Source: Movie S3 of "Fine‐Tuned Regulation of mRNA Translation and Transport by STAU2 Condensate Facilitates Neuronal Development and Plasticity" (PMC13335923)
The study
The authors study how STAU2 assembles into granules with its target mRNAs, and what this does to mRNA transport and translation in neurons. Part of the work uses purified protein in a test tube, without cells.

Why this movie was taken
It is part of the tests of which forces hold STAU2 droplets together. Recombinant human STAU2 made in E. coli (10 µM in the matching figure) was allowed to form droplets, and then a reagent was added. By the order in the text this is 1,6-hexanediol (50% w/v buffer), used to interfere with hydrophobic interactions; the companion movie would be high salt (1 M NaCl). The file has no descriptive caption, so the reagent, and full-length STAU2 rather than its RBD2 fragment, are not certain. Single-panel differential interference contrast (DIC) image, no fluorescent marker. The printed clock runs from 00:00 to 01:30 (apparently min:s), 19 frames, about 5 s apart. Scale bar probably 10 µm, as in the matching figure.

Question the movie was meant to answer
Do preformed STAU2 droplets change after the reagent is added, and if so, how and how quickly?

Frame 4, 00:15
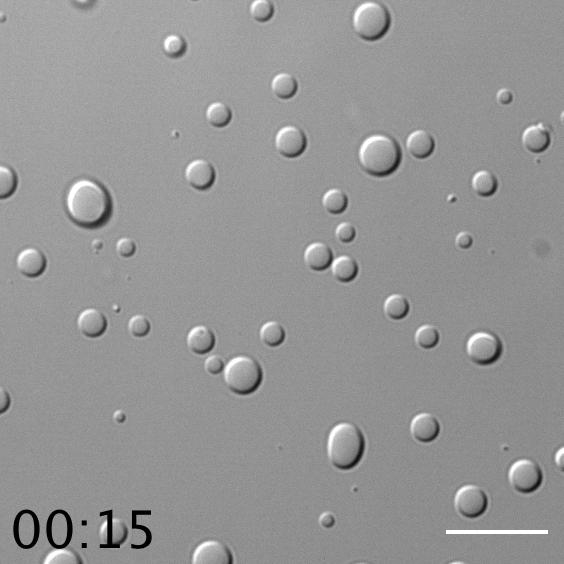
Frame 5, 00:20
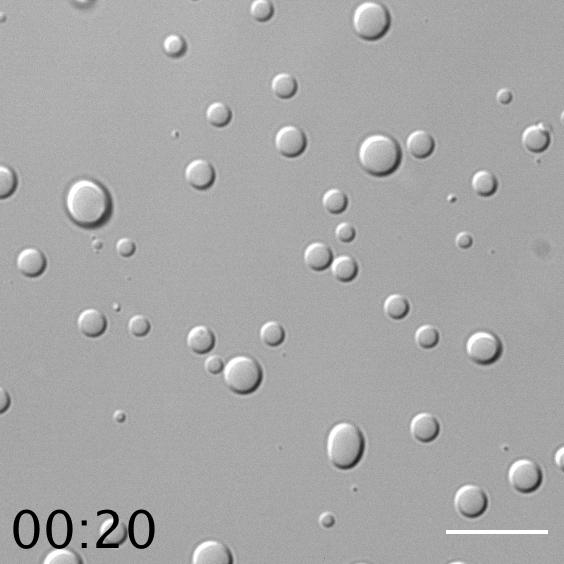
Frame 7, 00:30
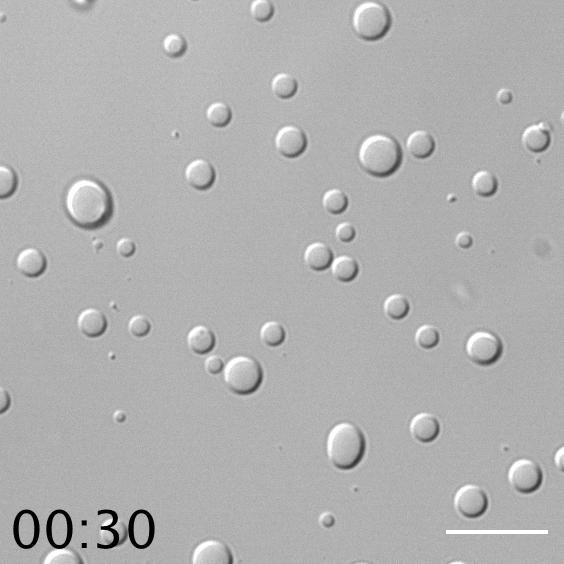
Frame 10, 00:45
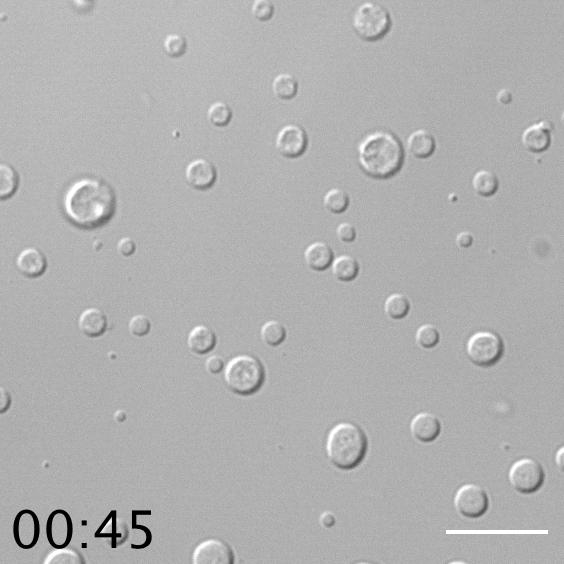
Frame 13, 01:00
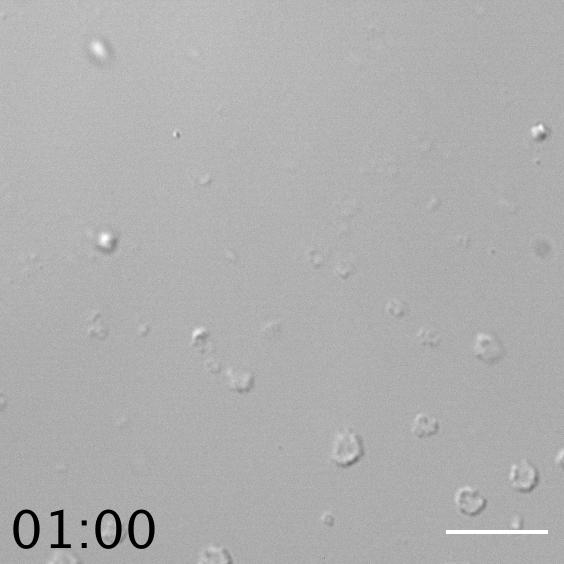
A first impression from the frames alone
Droplets break up inside, at near-constant outline, instead of shrinking from the surface. Frames: smooth interiors become mottled (frame 8-9 in the upper and left droplets, frame 10-11 lower right), with patches well under 1 µm to about 1 µm, while diameter stays the same or rises slightly; outlines become ragged only afterwards. Established: simple dissolution of a liquid droplet into an undersaturated solution should mainly shrink it from the surface, while a fast change of conditions can make a dense phase demix internally into vacuoles. Inference: reagent or water enters faster than STAU2 leaves, so dilute pockets form inside, or an uneven STAU2 network is exposed as its weaker contacts fail. This is the clearest clue to mechanism in the movie.

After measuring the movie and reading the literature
STAU2 droplets swell, hollow and mottle before vanishing
When a dissolving reagent reaches STAU2 protein droplets, the droplets that can be measured do not first shrink from the outside: most swell by about 5% in diameter and become patchy and optically thinner in the middle, and only then shrink, fray and disappear, in both of the paper's dissolution movies.

STAU2 droplets meeting a dissolving reagent do not begin by shrinking. In the main movie outlines stay mostly smooth to frames 9-10 while the inside changes: contrast falls, patches appear in the centre, then ragged fragments, then nothing. Mottling was detected in 15 of 19 measurable droplets, at frames 9-11. At that moment 13 of 15 were wider than at the start (median 1.05), and in 15 of 15 shrinkage or loss of the edge came one to four frames later. Fading frame 1 artificially to the same contrast gave no widening, no extra texture and no central thinning, so these are not by-products of fading. The reader's observation is confirmed, with onset at frame 9 rather than 8, and not shown for the smallest droplets.

The same order appears in Movie S2, by text order the high-salt test: onset in 9 of 16, wider in 8 of 9, shrinkage later in 9 of 9. The no-reagent movie S1 shows no mottling over seven minutes. A buffer-only addition was not filmed, so dilution or flow alone is not excluded, and the reagent labels are inferred.

The mechanism is untested. An approximate optical-thickness map shows the centre thinning relative to mid-radius at onset in 15 of 15 and 9 of 9 droplets. I favour swelling of a networked droplet followed by uneven failure, at about 55%. Slow shape relaxation in S1 fits this, as does pinning to glass. Two facts cut against it: swelling depends on size in S2 but not in the main movie, and an earlier edge-tracking method did not show swelling in the main movie. Internal demixing into vacuoles is possible, but the sign of the patches could not be determined. A flattening dome stuck to glass would also widen and thin in the centre. So the reader's 'dilute pockets' remain unproven.

The paper says that droplets 'gradually collapsed and eventually dispersed'; the passages found do not report swelling or mottling. Figure 3I/K, which shows the experiment, could not be opened. Swelling before dissolution is already measured in bulk (PMC11733949), and inclusions after changed conditions are general (PMC10275875). What is left is a single-droplet time course, alike in one movie each of two reagents. Confocal z-stacks with a tracer dye, plus buffer-only addition, would decide.

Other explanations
(a) True vacuoles by internal demixing, about 20%. For: patches lie inside the outline; inclusions are known after changed conditions (PMC10275875). Against: weakening attraction in a simple two-component system should not split the dense phase (established theory, so a multi-component path is needed); phase skewness is near zero (-0.03 main, +0.02 S2), so dilute pits are not separated from dense clumps.
(b) Base or surface effect: droplet stuck to glass, spreading, dome collapse or patchy detachment, about 20%. For: a flattening dome would widen the outline AND thin the centre; remnants stay in place to frame 13; S1 droplets look flattened. Against: it does not readily give submicron patches first. Cannot be excluded without z-stacks.
(c) Mechanical or dilution effect of adding any buffer, or optical mixing artefact, about 5%. Against: background stays quiet, patterns are confined to droplets and lead to break-up. The buffer-only test is missing.
(d) Surface-only dissolution: not supported; shrinkage follows mottling in 24 of 24 droplets scored in the two movies.

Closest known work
PMC11733949 (opened, passages read): nearest. Salt makes condensates swell, then dissolve, governed by cross-linking; gel-like ones become more liquid near dissolution. Same: swelling before loss. Left as new: the time course in single protein droplets, central thinning and mottling before shrinkage, and its likeness in two reagents.
PMC10275875 (opened, passages): vacuoles and swelling in enzyme-cut DNA droplets; states that inclusions are general in condensates, typically after bulk changes. Differs: enzyme fragments, minutes to tens of minutes, round vacuoles.
PMC12084347 (opened, keyword search only): hexanediol on FUS; no match for vacuole, swell, inhomogen or interior.
PMC11082165 (opened, passages): BSA droplets move towards conditions that dissolve them; no interior break-up in the passages read.
PMC12107180 (abstract only): MEX-5 dissolves PGL-3/RNA condensates.

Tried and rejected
First segmentation overestimated diameters and included the rim. First onset rule found 10 of 28. Full-circle edge tracking failed along the DIC null direction, and its median main-movie diameter at onset was 0.985, against the swelling; it mixed missing edges and false onsets (frame 15, after loss). Edges within 60 degrees of the shear axis, checked by a fade control, replaced it; so swelling rests on the shear-axis measure plus the oval-droplet axes. Earlier onset in larger droplets changed sign between a check/25 and is not claimed. The roughness measure in a check was insensitive (0 px at onset, 0.25 px three frames later in the main movie). Pits-versus-clumps test uninformative. Axis fits of the large left droplet erratic, not used. In non-onset droplets peak diameters up to 1.74 are fit failures. Ten searches, several off-topic, found no such report for STAU2; weak evidence of absence.

